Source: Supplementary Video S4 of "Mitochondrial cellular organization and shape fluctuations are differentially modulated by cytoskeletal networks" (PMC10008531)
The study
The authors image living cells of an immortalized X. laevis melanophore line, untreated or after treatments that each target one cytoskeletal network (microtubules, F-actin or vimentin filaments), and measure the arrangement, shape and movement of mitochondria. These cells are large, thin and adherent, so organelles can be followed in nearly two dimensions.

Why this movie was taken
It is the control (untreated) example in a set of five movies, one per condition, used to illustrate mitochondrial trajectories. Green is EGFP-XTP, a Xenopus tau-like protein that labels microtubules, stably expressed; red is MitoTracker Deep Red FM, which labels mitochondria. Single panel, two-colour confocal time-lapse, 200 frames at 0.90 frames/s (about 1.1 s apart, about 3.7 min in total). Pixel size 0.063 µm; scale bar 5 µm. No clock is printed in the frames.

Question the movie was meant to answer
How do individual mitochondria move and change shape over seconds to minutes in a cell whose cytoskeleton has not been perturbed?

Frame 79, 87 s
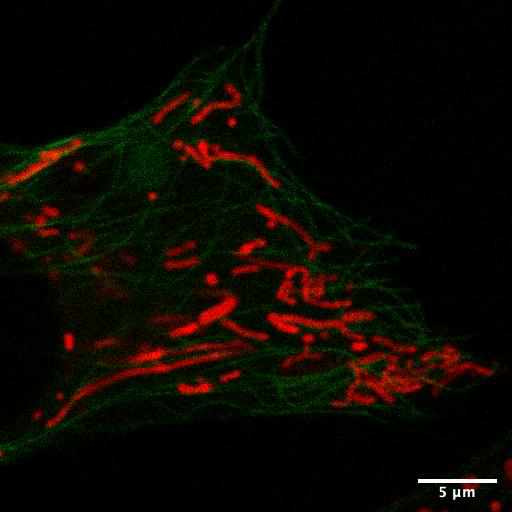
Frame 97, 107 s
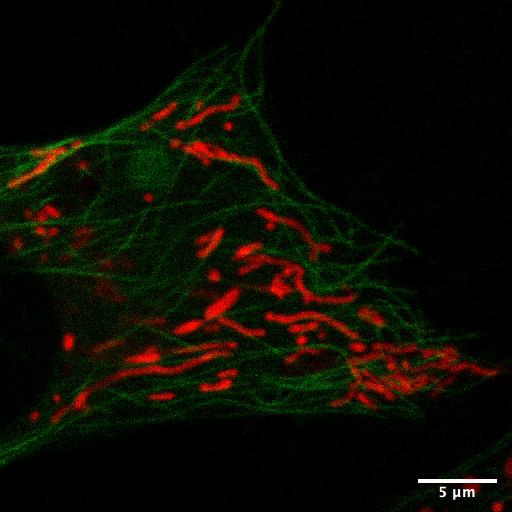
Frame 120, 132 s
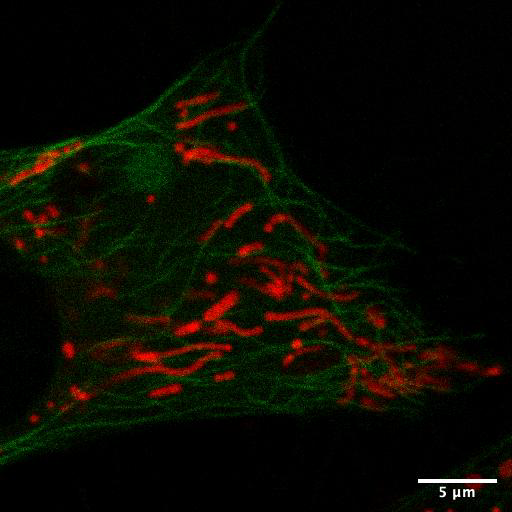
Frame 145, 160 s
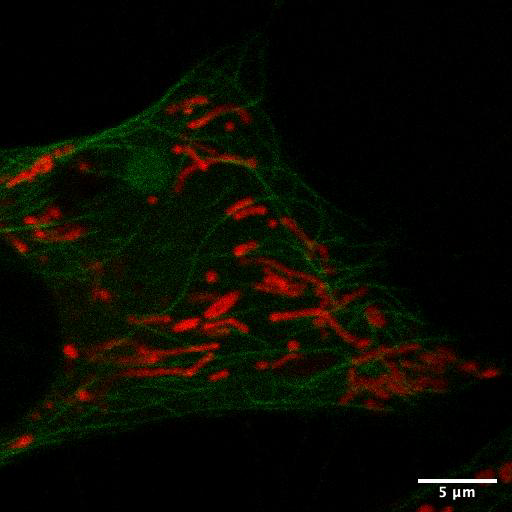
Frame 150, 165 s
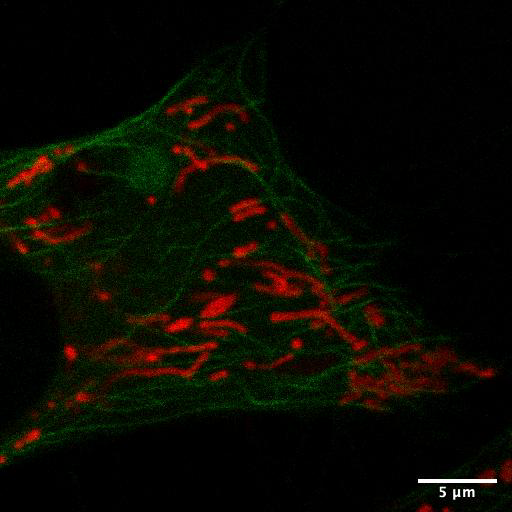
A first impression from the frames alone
The microtubule array of an untreated cell loosens, loops and loses contrast within four minutes, in a regional sequence. Seen: early EGFP-XTP filaments are dense and mostly straight. Loops appear in the bundle near the lower tip from about 81-86 s, the apical filaments bow by about 113-120 s, and the array is later sparser and less contrasted against diffuse EGFP-XTP. Bleaching alone would dim filaments and background together, and it would not bend filaments. Inference: contraction or loss of adhesion may slacken the tracks, with depolymerization or reporter release added, possibly driven by imaging light. It matters because this cell is the control for mitochondrial shape and motion, so some bending and stalling may reflect changing tracks. A focus shift remains a serious alternative.

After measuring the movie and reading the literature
Control cell's microtubule label fades as tracks buckle
In one untreated frog pigment cell, the microtubule marker on filaments halves within four minutes while the marker in the cytoplasm barely changes, and microtubules buckle in places, mainly near the tip; neither of two other untreated movies shows this, but a heavily bleached drug-treated one shows something similar.

No cause can be shown here: there is no tubulin label, z-stack, light-dose series or exchange measurement for the marker. What is seen is one control cell whose tracks change during the recording, 1 of 3 untreated movies opened.

The microtubule marker EGFP-XTP shifts from filaments towards cytoplasm from the first frame. Filament-to-diffuse contrast falls from 2.4 to about 1.2, half of it before frame 59, so it precedes the obvious loops. Corrected for a green gain step at frames 84-86, filament signal halves while diffuse signal barely changes. Filament width stays near 0.38-0.40 um, and mitochondrial sharpness and the nuclear profile hold, which argues against gross defocus. A small shift in plane remains possible.

Bending is real but local. A loop shows in the lower bundle by about frame 60, and the apical process bows by about frame 95. Against early images degraded to late contrast and noise, alignment falls clearly at the tip (0.50; controls 0.65-0.68) and slightly in the lower bundle, ambiguously at the apex, and not at left or centre. The array as a whole does not loosen: 12 of 32 tiles fall below controls and 11 rise above. Curvature over the whole array also matches degraded controls. The cell loses about 4% of its area, with partial edge withdrawal. Local compression during a small retraction is the best inference.

The claimed regional sequence fails for contrast: the lower bundle is last, with a half-time of 80 s.

Neither S1 nor S2 shows sustained contrast loss or any tile with a large drop in alignment (0 of 13); both are small crops. Latrunculin and vimentin-mutant movies are also flat. The vinblastine movie goes against uniqueness: it loses a third of its contrast and 10 of 27 tiles lose alignment, with bleaching to 0.37 of its start. Selective bleaching of bound marker is therefore a serious rival, although this control bleaches less and loses more contrast.

Mitochondria also change position less late in the movie, but so do those of S2 and S7, so this cannot be blamed on these tracks.

The source shows this cell at 0-93 s in a small crop without comment. It plots lateral microtubule motion and, under nocodazole, filament loss. Bending in living melanophores is already known (cited). What remains is one case of a known kind, a caution against treating this movie as a steady-state control.

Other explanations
1. Selective bleaching of bound XTP, with diffuse XTP refilled from outside the plane or field (about 35%). For: fall begins with illumination and is near-exponential; S8, the most bleached movie, also loses ratio. Against: S8 bleaches far more yet loses less ratio (34% v 47-51%); fast exchange of a tau-like protein (established knowledge, not measured here) would erase it. Needs FRAP or dose series; cannot be run. The first reader's statement that bleaching must dim both equally is too strong.
2. Small focus shift or cell rounding (about 20%, may add to the others). For: the round green body brightens and the apical process dims. Against: width, sharpness, nuclear profile and outside processes. It cannot make in-plane loops.
3. Ordinary motor-driven buckling without retraction (about 30% for the loops). For: a loop grows in S1; lateral microtubule motion is plotted in the source. Against: tip alignment declines progressively.
4. Display gain alone: excluded by continuity across the step.

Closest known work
Nearest: PMC10008531 (source, opened): same line and label; lateral microtubule motion in untreated cells (S7, S8) and filament loss under nocodazole (S1). Left as new: the same kind of contrast loss with local buckling inside one unperturbed control within 4 min.
PMC11697242 (opened, passages): microtubule bends attributed to nonthermal forces, in fixed fibroblasts; it cites a study of microtubule bending in living X. laevis melanophores, so buckling itself is known in this cell type; that study was not opened.
PMC4052817 (opened, passages): blue light acts on Xenopus melanophores through melanopsin, PKC and calcium; nothing on microtubules in what I read.
PMC8718804 (opened, passages): blue light alters motility of PC3 cells; other cell and readout.
PMC12709440 (opened, passages): microtubule loss activates RhoA and retraction, microtubules buckle at the membrane; a model.
PMC9283365 (abstract opening only): contractility and microtubule buckling, model.

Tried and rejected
Display gain as cause. Uniform bleaching. Gross defocus. Whole-array bending: not beyond controls in curvature, and nearly as many tiles gain alignment as lose it. Claimed regional order of contrast loss: contradicted. Uniqueness among all six movies: withdrawn, S8 shares part of it. Mitochondrial slowing as specific: 10-s correlation also rises in S2 (0.76 to 0.92) and S7 (0.72 to 0.86). Skeleton length drop after f148: not used, the red gain step enlarges the mask. Duplicate frames: none. Checks gave no result; redone. Searches for microtubule loss under blue light: no direct match. Limit of a check: its controls model contrast and noise, not normal movement.

